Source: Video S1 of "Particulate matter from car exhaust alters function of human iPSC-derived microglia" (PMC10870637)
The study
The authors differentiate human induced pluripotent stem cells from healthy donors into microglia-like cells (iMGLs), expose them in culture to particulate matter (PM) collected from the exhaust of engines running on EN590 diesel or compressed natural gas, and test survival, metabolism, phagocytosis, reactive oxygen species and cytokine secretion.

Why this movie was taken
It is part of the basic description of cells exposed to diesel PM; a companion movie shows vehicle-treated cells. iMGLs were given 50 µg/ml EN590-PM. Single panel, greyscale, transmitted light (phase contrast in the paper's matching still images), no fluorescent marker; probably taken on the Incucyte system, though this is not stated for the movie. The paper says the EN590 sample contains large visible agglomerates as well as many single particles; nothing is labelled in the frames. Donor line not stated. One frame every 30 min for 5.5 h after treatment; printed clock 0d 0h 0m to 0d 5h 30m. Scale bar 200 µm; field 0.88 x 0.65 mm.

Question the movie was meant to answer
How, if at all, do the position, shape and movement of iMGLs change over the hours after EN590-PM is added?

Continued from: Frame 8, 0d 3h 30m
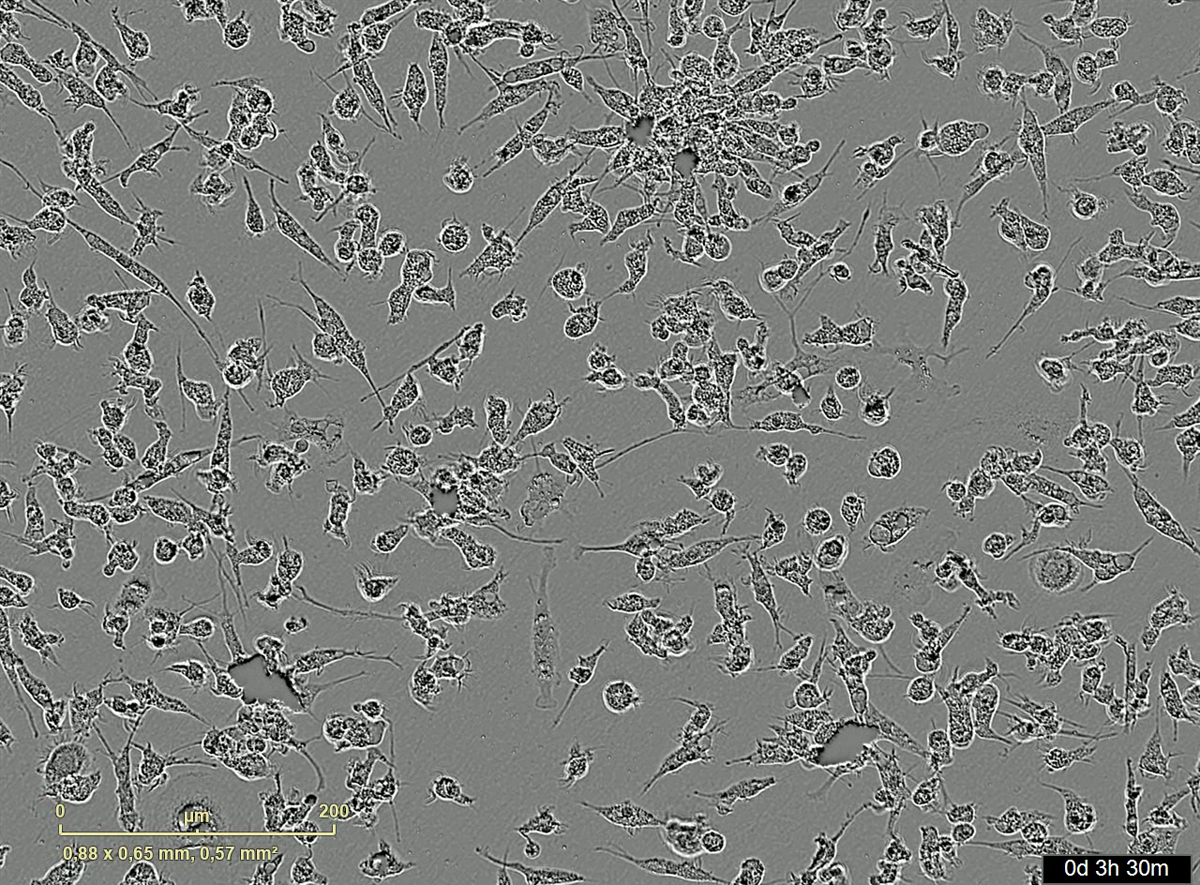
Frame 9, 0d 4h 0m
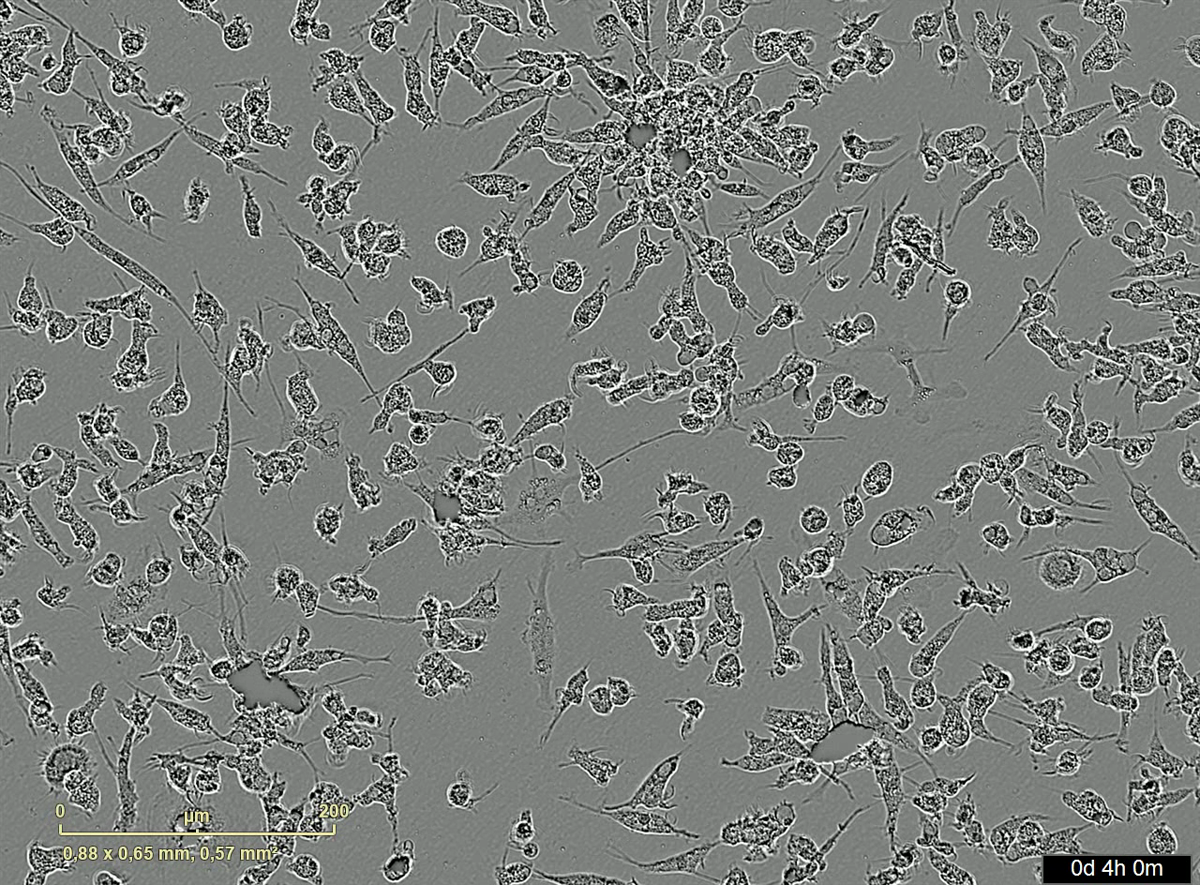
The microglia-like cells keep exchanging places around the agglomerates while the material itself shifts by only about 4 µm or less, so the cells' pulls are roughly balanced for now. Beneath the lower-left patch, the tight clump has opened up: some cells still line its lower edge, but others now lie below or to the right, so the bunching was reversible. The plump cell on its left flank is gone from that position, with a small round cell at the upper left corner, yet the spindle on the upper right keeps its grip. The exposed outline is scarcely changed, again without evidence of bulk clearance.

The starburst around the upper-middle particles has persisted for a second interval, with many spindles still aligned radially. That makes sustained attachment or inward polarity likelier than a chance arrangement; in the companion vehicle movie no place shows alignment this strong.

Elsewhere, the small pale cell above and left of the lower-left agglomerate, left behind by the earlier retraction, has flattened and grown faint again in place, probably by re-spreading, though injury is possible. The flat cell below the upper cluster still retains its angular dark body, while its pale neighbour has narrowed but keeps a broad sheet at one end, consistent with directional protrusion.

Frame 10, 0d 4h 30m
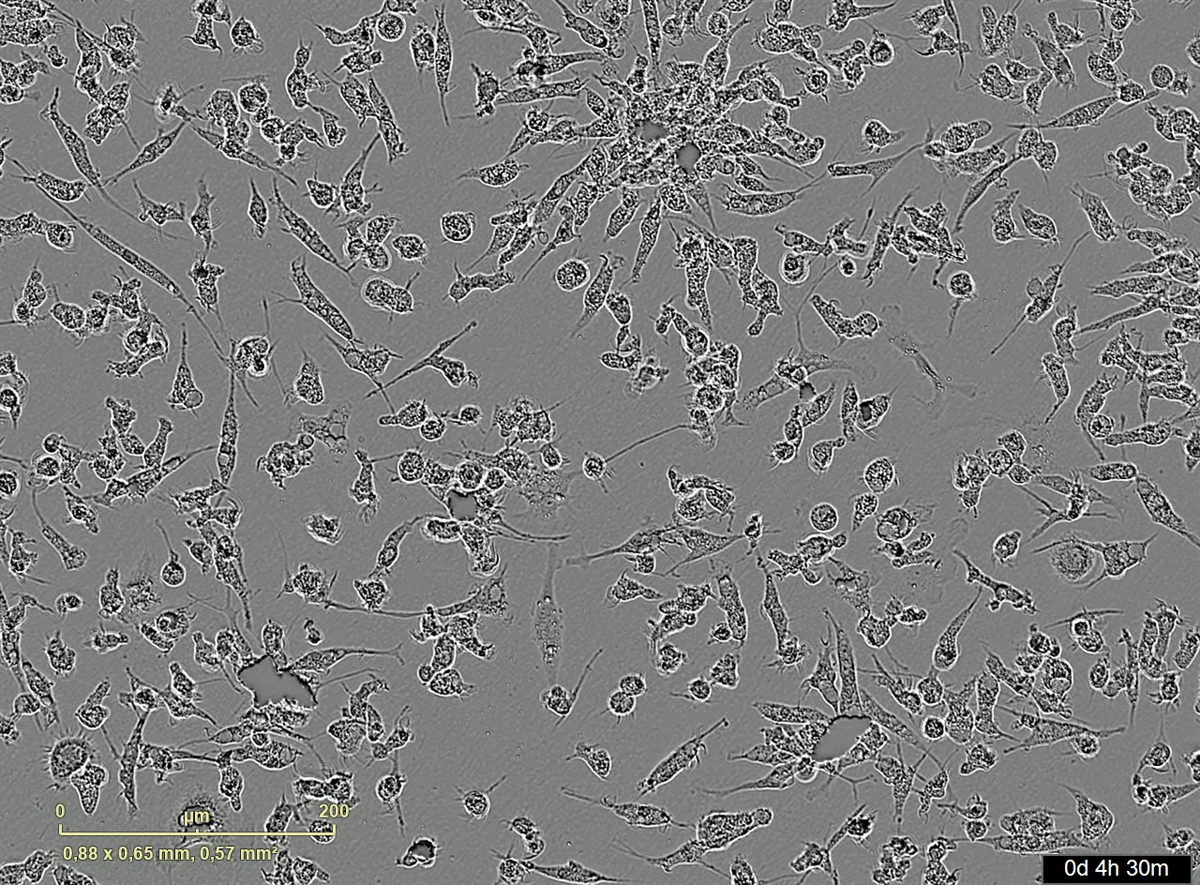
The microglia-like cells keep renewing their contacts with the agglomerates, and the material still shows no sign of bulk clearance. At the lower-left patch, the small round cell has left the upper left corner and that edge is bare. The upper-right spindle still grips, and the cells beneath have regrouped into a layer along the lower edge. The central particle has a large, smooth-rimmed cell against its lower side, while others have clumped just above, so its collar is also turning over. As the collar changes, the particle has slid about 9 µm to the right, back toward where it lay at the start, so the net pull on it has reversed.

The starburst persists for a third interval with the particle spacing little changed, favouring sustained adhesion or polarity. The constant spacing does not mean the particles are fixed, since the pair has turned by about 50° since the start.

The pale flat cell has reversed its shape: the broad lower sheet has become a thin tail and the opposite end has widened, probably as protrusion switched ends. The faint granular cell above the lower-left patch stays in place but is smaller, with fine streaks beside it. Retraction is likely, though injury remains possible.

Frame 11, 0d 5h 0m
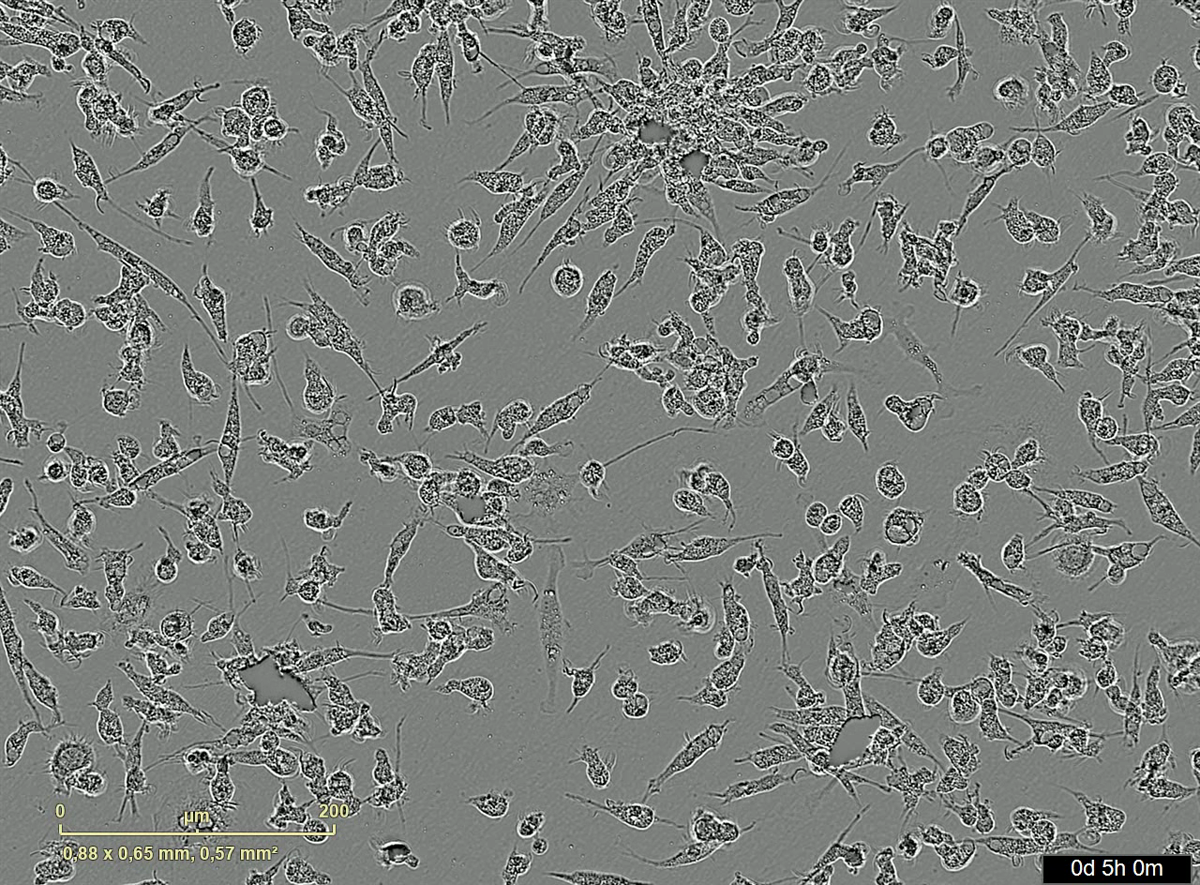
The microglia-like cells are still exchanging contacts around the large agglomerates, while two appear to be carrying smaller pieces. To the right of the flat cell that holds the angular body, a cell with a featureless, sharp-edged inclusion lies roughly 30 µm farther right, still with it. Near the bottom, another cell has moved about 20 µm leftward with a similar body. Both have probably held these bodies since the first frame. If they are the same cells, 0.6 to 1 µm/min is ordinary crawling, and cargo moving with its cell favours firm binding or uptake of small PM fragments, though a vacuole remains possible.

The large agglomerates shift by only a few micrometres. At the lower-left one, cells have reoccupied the upper left corner and others crowd the right flank, while the lower layer and upper-right spindle hold on. The smooth-rimmed cell has left the central particle. At the lower-right agglomerate, the tall tapered cells have become bulkier and shorter, probably by contraction.

The starburst persists, and the chain beneath it has thickened into a clump again.

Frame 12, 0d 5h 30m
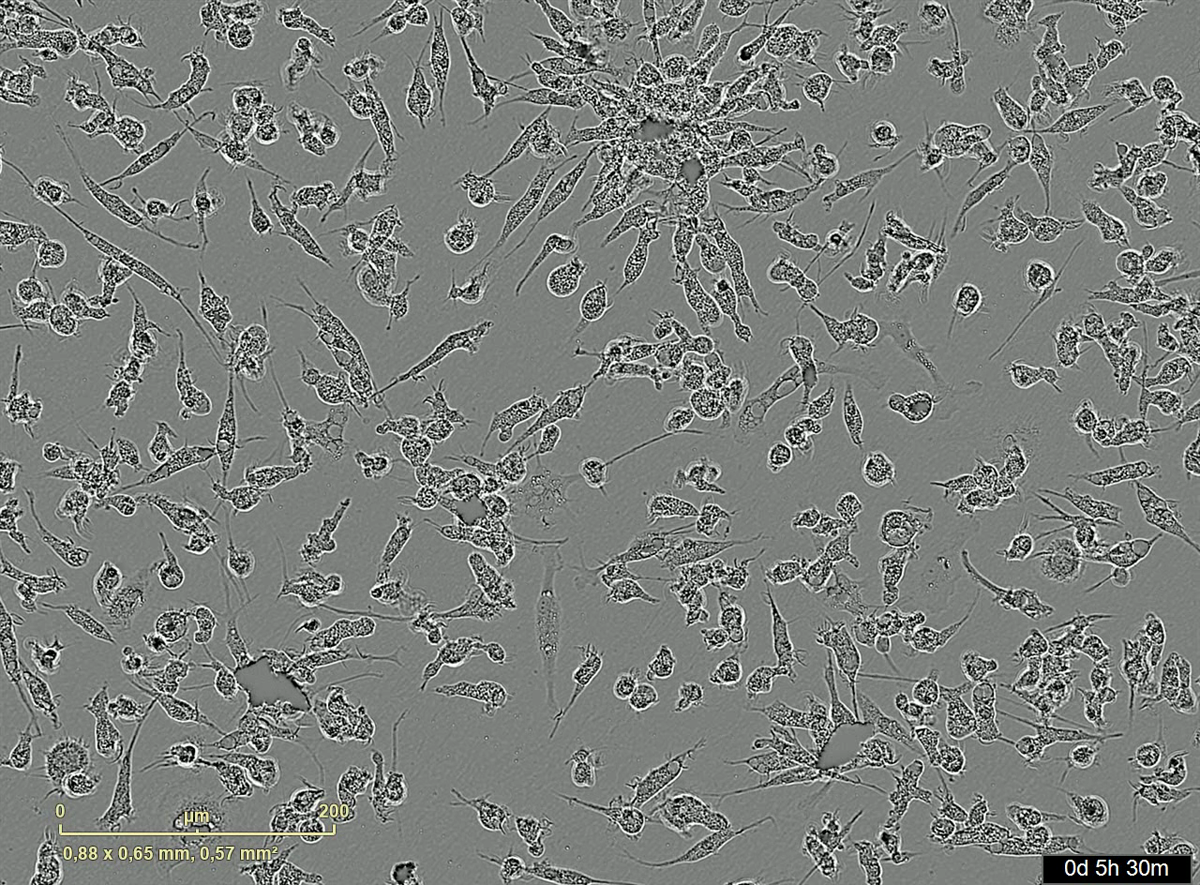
The microglia-like cells end the movie still motile and adhesive, holding the large agglomerates without clearing them. At the lower-left patch, cells have left the upper left corner again, while one rounded cell grips the left edge and the right flank has bunched into a compact clump, probably by contraction and mutual adhesion. The lower layer and upper-right spindle persist. Over the whole movie this patch has been moved about 24 µm and turned about 20° at constant exposed area. At the lower-right patch, the bulky upper cells have stretched back into tapers ending on the material, so their shortening was temporary.

Below the upper-middle particles, a loose chain has been replaced by elongated cells aligned as spokes, extending the starburst and favouring polarity or tension centred there. Near the bottom, the cell with the sharp-edged body has moved about 15 µm in a new direction, still with it; it wanders rather than travels, which supports bound or ingested cargo.

Over 5.5 h, cells gathered, reshaped and dragged PM without obvious widespread death. The companion vehicle movie shows rounder cells and no starburst, so these changes are probably PM-related, though it is one denser field.

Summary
Microglia-like cells survey by extending actin-based processes, crawl, and grip what they meet. Here they gathered on EN590-PM agglomerates, probably the featureless patches, kept remodelling those contacts and moved the material. At 0 h, many cells were round and short-spiked; some already crowded the upper-middle, central and lower-left agglomerates, while the lower-right one was largely bare. By 30 min, more cells were irregular or tapered. By 1 h, cells had converged on the lower-right agglomerate, and they still gripped its upper edge at 5 h 30 min. Neighbours came and went, and clumps without visible PM formed and dissolved. Against fixed specks on the substrate, the lower-left agglomerate moved about 24 µm and turned about 20°, the right-hand upper-middle one moved about 28 µm, and the central one moved about 20 µm and came back. Radial alignment around the upper-middle particles stood out by 3 h and was a clear starburst from 3 h 30 min to the end. Exposed areas fluctuated with cover but did not decline overall. The large agglomerates were not visibly cleared, and I saw no widespread death, though death was not measured.

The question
The movie answers partly. After EN590-PM, positions changed: cells converged on the lower-right agglomerate (0 h versus 1 h and 1 h 30 min) and stayed around the others. Shapes shifted from many round, spiky cells to more tapered, clumped ones by 1 h 30 min, with radial spindles around the upper-middle particles at 4 h and 5 h 30 min. In the companion vehicle movie most cells stay round, no starburst forms, and the cell pattern changes less between frames (map correlation 0.63–0.74, versus 0.49–0.66 with PM). This suggests larger displacements with PM, but the vehicle field is denser, each condition is one field, and 30-min intervals prevent tracking most cells, so no change in speed can be claimed. Accumulation at agglomerates and their displacement are the best-supported PM-related events; chemotaxis and chance contact followed by adhesion remain indistinguishable.

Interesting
1. Cells formed a lasting starburst around the upper-middle particles and moved several agglomerates in different directions, so medium flow is an unlikely cause. They are probably pulling on loose material while trying to engulf it; macrophages are known to exert strong actomyosin forces on phagocytic targets (PMC8585483). A shared chemical cue could also orient them: ADP speeds human iPSC-microglia through P2Y12 and P2Y13 (PMC8906810). The motion is clear; its cause is uncertain. Inert beads of matching size, purinergic-receptor blockers and traction-force imaging would separate particle chemistry, signalling and tension.

2. Several long bipolar and flat cells stayed nearly in place for 5.5 h while short cells moved among them. They may be a more adherent or more mature state. I am fairly confident of the difference in mobility, not of identity. Faster tracking followed by staining for microglial and progenitor markers would test this.

3. A few cells held sharp-edged bodies from the first frame onward and moved with them, for example about 30 µm between 4 h 30 min and 5 h. Cells may swallow or drag small fragments while only gripping large ones. Confidence is moderate for carriage and low for ingestion, since vacuoles and surface binding remain possible. Confocal z-stacks with membrane and lysosome dyes, with and without cytochalasin D, would test uptake.

